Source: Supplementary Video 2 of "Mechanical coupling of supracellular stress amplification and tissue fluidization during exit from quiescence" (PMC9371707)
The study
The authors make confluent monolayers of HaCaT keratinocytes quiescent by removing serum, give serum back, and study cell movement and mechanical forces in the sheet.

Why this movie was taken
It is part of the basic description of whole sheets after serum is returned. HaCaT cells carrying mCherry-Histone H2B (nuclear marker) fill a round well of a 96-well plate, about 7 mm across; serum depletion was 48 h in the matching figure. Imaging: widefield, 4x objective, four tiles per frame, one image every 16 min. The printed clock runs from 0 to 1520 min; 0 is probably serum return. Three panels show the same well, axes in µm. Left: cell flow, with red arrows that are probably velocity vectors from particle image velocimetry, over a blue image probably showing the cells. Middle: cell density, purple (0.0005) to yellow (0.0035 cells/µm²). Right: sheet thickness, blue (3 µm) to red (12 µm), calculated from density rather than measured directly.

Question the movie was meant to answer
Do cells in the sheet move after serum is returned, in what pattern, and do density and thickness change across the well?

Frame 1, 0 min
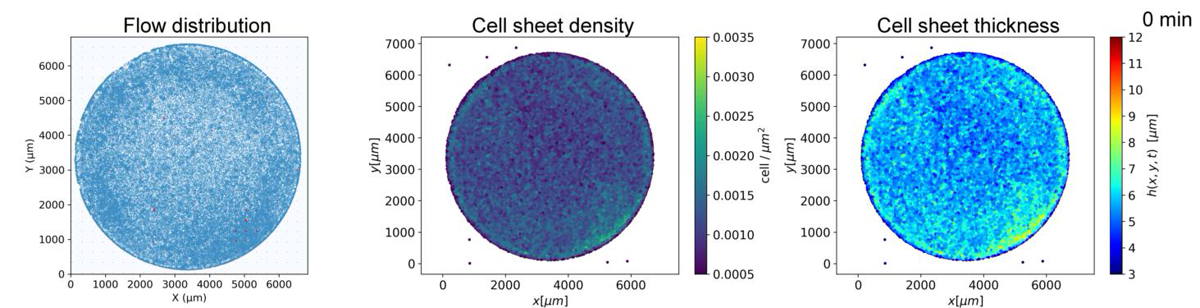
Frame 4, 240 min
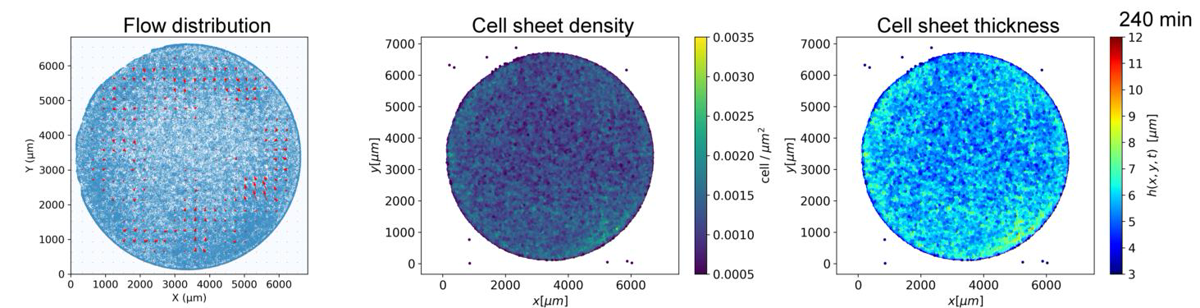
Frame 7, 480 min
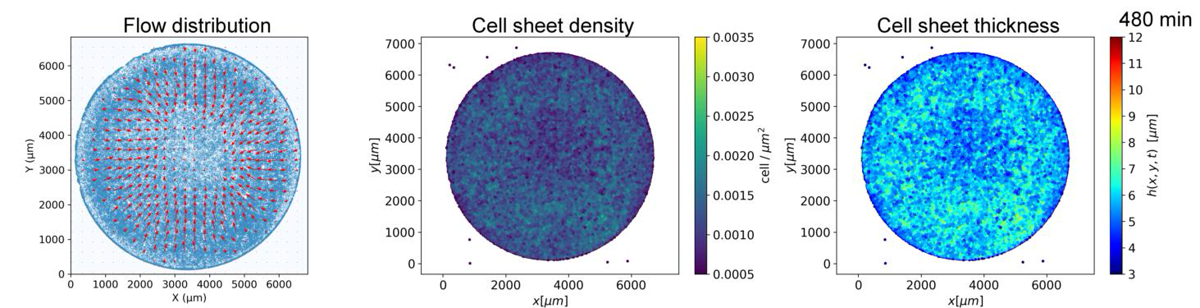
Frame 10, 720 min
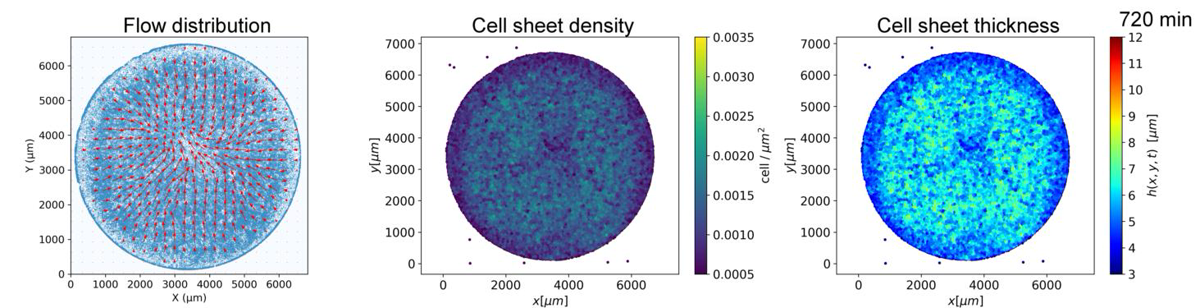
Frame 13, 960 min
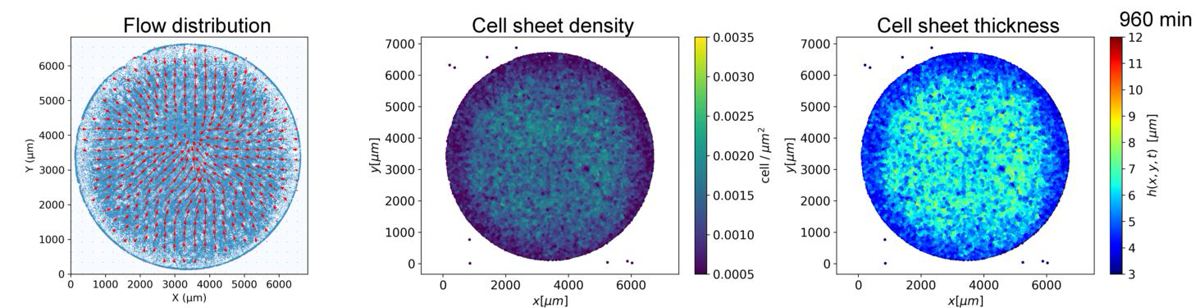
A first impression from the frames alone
Movement is recruited from the margin inward, far faster than the cells travel, although the margin is not free. Seen: vectors appear first as groups inside the wall, join into a ring, and the quiet centre shrinks until it disappears by 640 min. The notes put the boundary advance at about 1 mm in 4 h and cell drift at 20 to 40 µm/h. Known: a free edge or an ERK wave can recruit followers in other epithelia, but no wound is present here. Inference: there may be a purely mechanical explanation. If every cell switches on contractility together, forces balance in the interior and are unbalanced only where the sheet slips weakly at the wall, so motion would spread inward against substrate friction without any travelling signal. A relayed ERK or tension wave is the main alternative, and earlier polarity order in the denser outer zone is a third.

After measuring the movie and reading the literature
Sheet flow spreads inward, in one well
After serum returns, coordinated flow in one round keratinocyte sheet begins in an outer ring and takes over the quiet centre about seven times faster than the cells move, but a second well given the same treatment mostly starts in its interior, so the order is seen in 1 of 2 wells and its cause is untested.

A quiescent keratinocyte sheet in a round well gets serum back. The first reader saw arrows begin near the wall and close in on a quiet centre. In this well that is real. Arrows show it, but arrows can hide slow motion, so I turned the density panel into cell counts and asked how many cells cross each circle. Cell number is conserved within 3%, so this gives radial velocity with no arrow threshold. Before about 240 min nothing coherent rises above noise. Then the zone beyond about 2 mm moves inward while the inner 1 mm is still or slightly pulled outward, and the boundary reaches about 0.7 mm by 680 min. It travels at about 200 µm/h (bootstrap 111-244), some seven times faster than cells. The times do not separate constant speed from square-root spread.

The order is not general: it holds in 1 of 2 serum-returned wells. The well in Movie S1 is a different one, because its fine nuclear texture does not match this movie in any orientation while same-well controls do. There the interior precedes the outer zone in 6-7 of 8 octants, depending on threshold, with one octant clearly the other way. The tracking finds almost no radial flow in the quiescent well and recovers imposed shifts.

The proposed cause was contraction everywhere, unbalanced only at the wall. Contraction does start at once in the one field filmed. But flow comes hours later while traction falls, the layer by the wall is slower than the layer inside it, the second well starts mostly inside, and Rac1 inhibition leaves the traction burst but stops motion. In its favour, myosin inhibitors reduce motion, the paper's parameters give a similar spreading rate, and its fixed-wall model shows a ring of displacement.

I favour polar ordering of motile, coupled cells that starts where conditions allow. In one field, quadrants drift differently and then align. The same group later reported this transition in the same wells by annihilation of vortex pairs. The symmetrical ring fits this less well, and the denser rim may have started it. ERK relay was not measured. Cause is inferred throughout.

The source paper reports inward flow but no order of onset; a kymograph has an undiscussed slanted onset. What remains new is a front speed in one well and a counter-example in another. Onset maps from the eight recorded wells would settle it.

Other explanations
1. Reader's wall imbalance after synchronous contraction with frictional spreading (about 15% as main cause). For: traction rises at once; blebbistatin and Y-27632 reduce both traction and motion; paper's hE/Γ is about 128 µm2/s and the square-root fit (112-117 µm per root-minute) implies about 50-220 µm2/s depending on the prefactor, same order (my arithmetic); the fixed-wall model gives a ring of displacement round a quiet centre. Against: coherent flow is absent before about 240 min and grows while traction falls; the layer at 3050 µm moves less than that at 2700 (17 against 22 µm), so it is stretched, not slipping freely; the second well is mostly interior-first; Rac1 inhibition separates traction from motion.
2. Relayed ERK/EGFR or tension wave (about 15%). For: constant speed is allowed; EGFR and ERK inhibitors stop migration. Against or untested: no sensor; requirement does not show a travelling wave; speed law undecided.
3. Initial density gradient (about 15%, perhaps as starter of the ring). For: the rim is denser at the start (1391 against 1100 cells/mm2), and first flow runs down the gradient. Against: flow goes far past equality, to about 700 at the rim and 2000 at the centre; the S1 well also has a brighter rim and dimmer centre (brightness only) yet mostly starts inside.
4. Display threshold or rounding alone (under 5%): excluded by mass balance.

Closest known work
PMC11023523 (same group 2024; opened by keyword passages) is nearest: HaCaT in 7 mm wells of 96-well plates, serum depletion and return, disorder-to-order transition within about 10 h into flow toward the centre, driven by vortex-antivortex annihilation, n = 8 wells; later reversal. Same system and ordering. Left as new, in the passages read: the quiet-zone radius against time (about 200 µm/h) in one well and the opposite starting place in a second.
PMC9371707 (source, opened): same well and inward flow, no front or onset order.
PMC6131553 (same group 2018; opened by keyword passages): coordinated locomotion throughout the sheet without wound edges; no margin-inward order in the passages seen.
PMC7235313 (opened by keyword passages): polarisation wave moving from a free edge into the bulk; needs an edge.
PMC5990758, PMC4109844 (abstracts only): velocity or directionality waves in migrating sheets.

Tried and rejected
Display-threshold artefact: rejected. Speed law: undecidable with 7 or fewer usable points 80 min apart; an earlier script gave no output.
Is S1 the same well? My first low-pass map correlation was ambiguous (up to 0.41 at time 0, 0.81 at the end because both wells become centre-heavy). A fine-texture test settled it: controls on the same well give 0.49-0.93, the unrelated quiescent well 0.06, and S1 against the main movie at most 0.067 over 8 orientations, shifts and 5 scales. So they are different wells.
S1 method check: imposed shifts of 5-40 µm recovered within about 1.5 µm; quiescent-well radial motion mostly under 1 µm per 80 min, up to 1.7 in the innermost annulus. Onset against radius in S1 is only moderate (rho 0.38) and against initial brightness weak (rho 0.16).
Could not be run: onset maps in the other recorded wells, polarity, defects or ERK.

